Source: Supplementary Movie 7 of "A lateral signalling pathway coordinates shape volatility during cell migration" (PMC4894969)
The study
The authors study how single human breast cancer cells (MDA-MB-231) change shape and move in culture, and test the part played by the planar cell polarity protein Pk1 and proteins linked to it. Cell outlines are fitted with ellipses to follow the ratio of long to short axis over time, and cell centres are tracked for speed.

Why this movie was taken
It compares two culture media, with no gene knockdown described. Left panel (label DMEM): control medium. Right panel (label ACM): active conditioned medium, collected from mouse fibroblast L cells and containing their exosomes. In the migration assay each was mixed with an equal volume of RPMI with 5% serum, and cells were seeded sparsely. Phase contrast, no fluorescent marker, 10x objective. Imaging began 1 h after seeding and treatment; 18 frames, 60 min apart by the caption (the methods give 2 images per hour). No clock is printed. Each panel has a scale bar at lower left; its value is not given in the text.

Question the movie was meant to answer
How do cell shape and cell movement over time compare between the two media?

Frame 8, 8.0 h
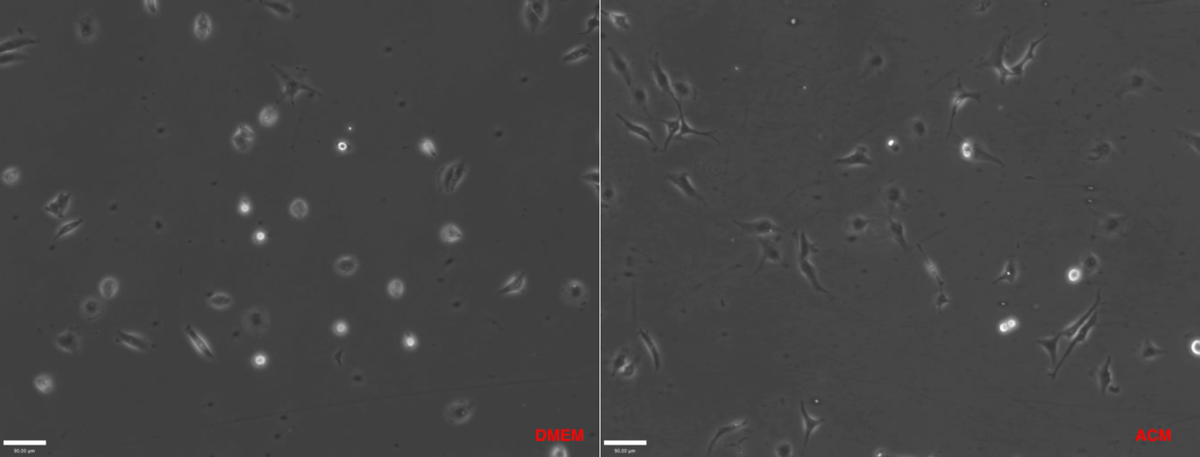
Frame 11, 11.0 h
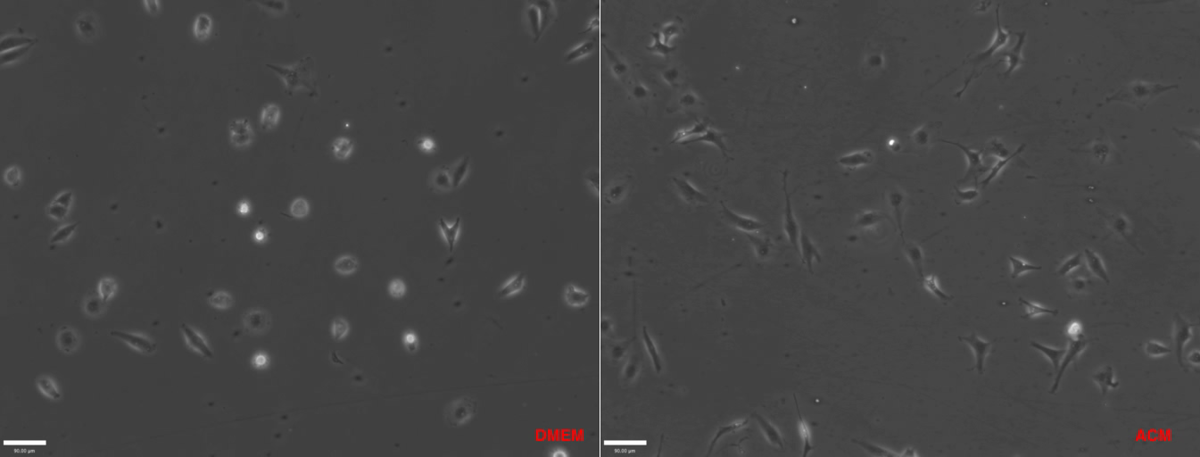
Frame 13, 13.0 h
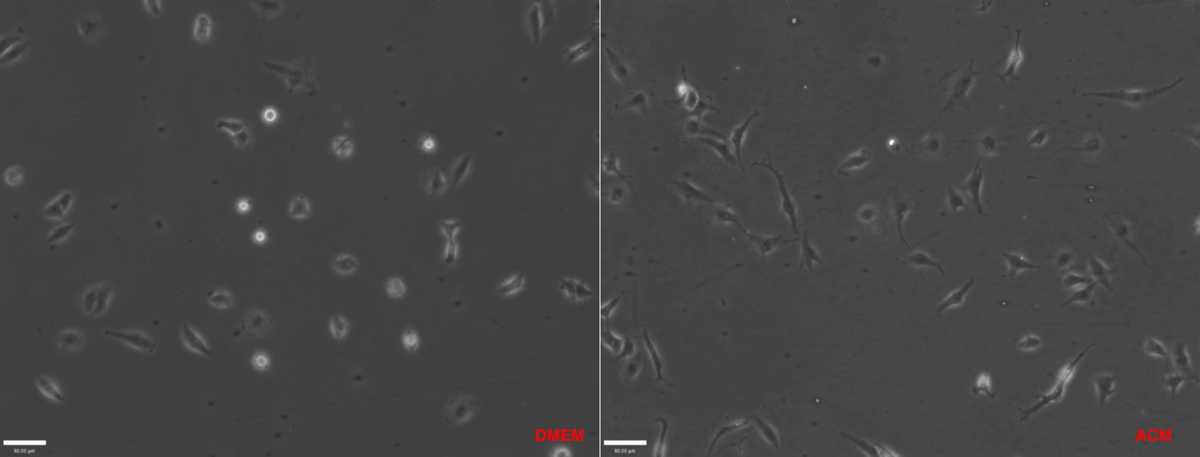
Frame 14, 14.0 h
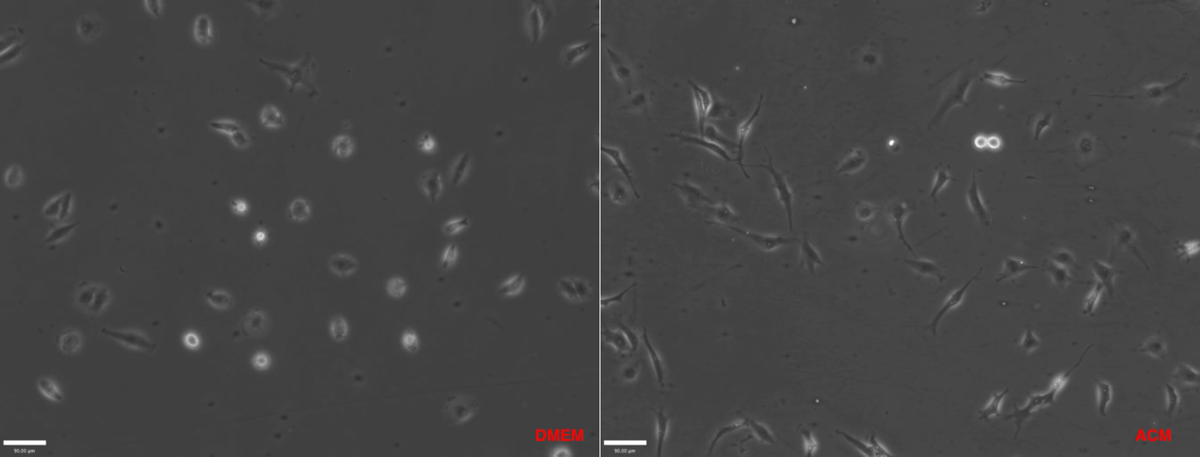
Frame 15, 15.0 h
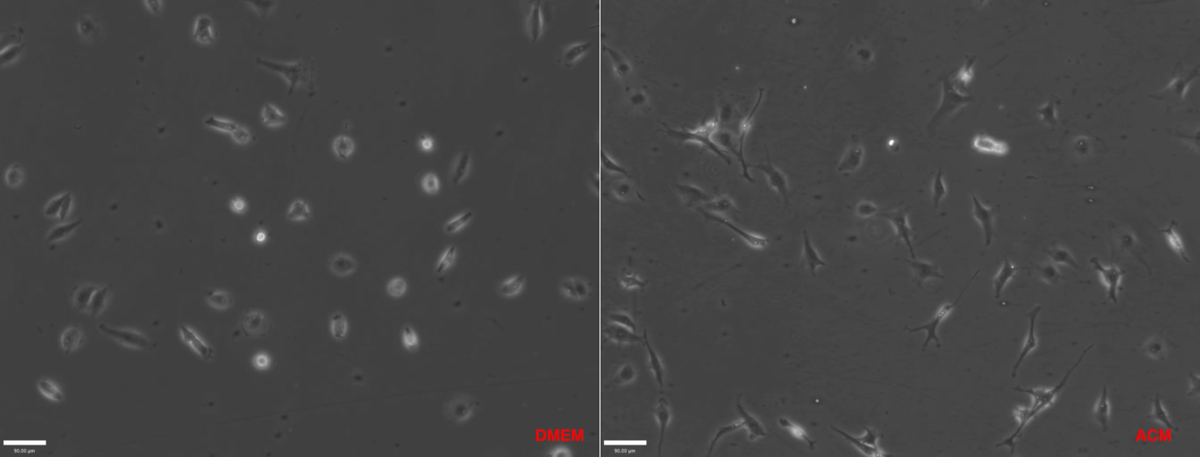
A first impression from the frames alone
Spindle shape without travel: elongated DMEM cells hold position for about ten hours. Seen: two DMEM spindles among the lower cells keep nearly the same place from 8 to 18 h, and other late ovals and spindles also hardly shift, while ACM cells of comparable shape move. Inference: elongation and locomotion are separable steps. These cells may have two equal ends, or a rear that does not release. A raised axis ratio would then not report motile polarity.

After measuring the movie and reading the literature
Long, thin cancer cells need not travel
In control medium a few breast cancer cells become spindle-shaped and some stay in place for hours, but of the two examples chosen one creeps steadily after 12 h and the other rounds up, probably divides and re-forms as a pair; that long shape does not ensure movement is already reported in the source paper and for the same cell line elsewhere.

The test this claim most needs came out undecided. At AR of at least 1.5, DMEM tracks run at 4.8 um/h and ACM at 10.8, p=0.27 (9 and 12 tracks); a looser filter gives p=0.01-0.03, but 6 of the 9 strict DMEM tracks prove to be touching cells, a daughter pair or a cell with debris. One field cannot settle it.

The two cells named by the first reader do not hold as described. The right spindle has little net movement (7 um), but at 14 h it is a refractile ring and at 15 h it re-forms on the same axis as a larger, two-lobed body. I read this as a division, about 80% likely, though it was a nearly fixed spindle for some nine hours before. The left spindle moves about 38 um after 12 h toward one advancing tip, so it does not have two equal ends. By eye two other DMEM spindles stay in place to 18 h. Counting the right cell up to 13 h, 3 of 5 single spindles kept place. An ACM spindle does so too.

DMEM cells are clearly slower while fairly round (1.5 against 9.0 um/h at AR 1-1.25; 19 and 16 tracks), so slowness is not peculiar to spindles. Speed follows shape fluctuation in both media with AR held constant (partial rho 0.73 and 0.82; 25 and 10 cells). Against a simple story, mean AR also correlates with speed in DMEM (rho 0.58), and mask errors may inflate the fluctuation result.

This is close to the paper's own thesis. It calls DMEM cells slow and static and relates volatility to speed. It reports high-AR spindles with inhibited migration after Smurf2 silencing. Movie 8 agrees: elongated siSmurf2 tracks run at 7.1 um/h against 20.6 in siCtrl (15 and 16 tracks, p=0.004), although only 3 of 15 are below 6 um/h. The paper's 'low AR state' leaves out the few DMEM spindles.

PMC8833404, opened, reports spindle-shaped cells of this line that show no displacement, with front growth and rear retraction uncoordinated. That is the reader's inference, in print.

So the general statement is right and known. Its mechanism, equal ends or a rear that does not release, is untested in DMEM cells. What remains is a small exception in one field, and a caution that hourly frames can hide a division within an apparently stationary spindle.

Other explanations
1. Division or pairs. Right spindle about 80% likely a division (1 of 2 named cells), and two other late spindles are daughters. Against as full cause: the right cell was already a nearly fixed spindle before rounding, and 2 other spindles held place without rounding in the hourly frames.
2. Two equal ends, or a rear that does not release: about 25%, untested. For: both tips of the right cell nearly fixed before 13 h. Against equal ends: the left cell has one advancing tip and the body follows.
3. Delayed spreading: about 40%, can hold together with the main reading. For: many DMEM cells are still round and bright at 1-3 h when ACM cells have spread (supplied frames; two cells); the left cell moves only after 12 h. Against: spindles at (65,235) and (578,62) stay to 18 h. A longer movie is needed.
4. Drift or repeated frames: rejected.
5. Chosen examples: partly true; stationary spindles also occur in ACM.

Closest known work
Nearest outside paper: PMC8833404 (opened). Same cell line, time-lapse: a fraction of spindle-shaped Morphotypes 3 and 4 (and of 7) 'showed no displacement' while making lamellipodia in opposite directions, 'indicating a lack of coordination' of front growth and rear retraction. Same claim and suggested mechanism; differs in fibronectin coating, medium and no exosome comparison.
PMC4894969 (source, opened): same dissociation in Smurf2-silenced ACM cells; DMEM cells called low AR.
PMC4049640 (opened by passage): MDA-MB-231 shape and motion through the cell cycle, with rounding and division; bears on rival 1.
PMC3522597 and PMC4910015 (search openings only): leads, not tests.
What is left as new: only that a few control-medium cells in this movie do it.

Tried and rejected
The matched-AR test between media failed: strict filter p=0.27, AR 2-4 p=1.0; looser filter p=0.012-0.033, with 6 of 9 strict DMEM tracks not single cells. Dark-body segmentation failed in most frames and was not used. First tracking run gave no output, repeated in a check. Drift and repeated frames rejected. My earlier statement that mean AR does not predict speed holds for ACM only (rho 0.02, n=10); in DMEM rho is 0.58.

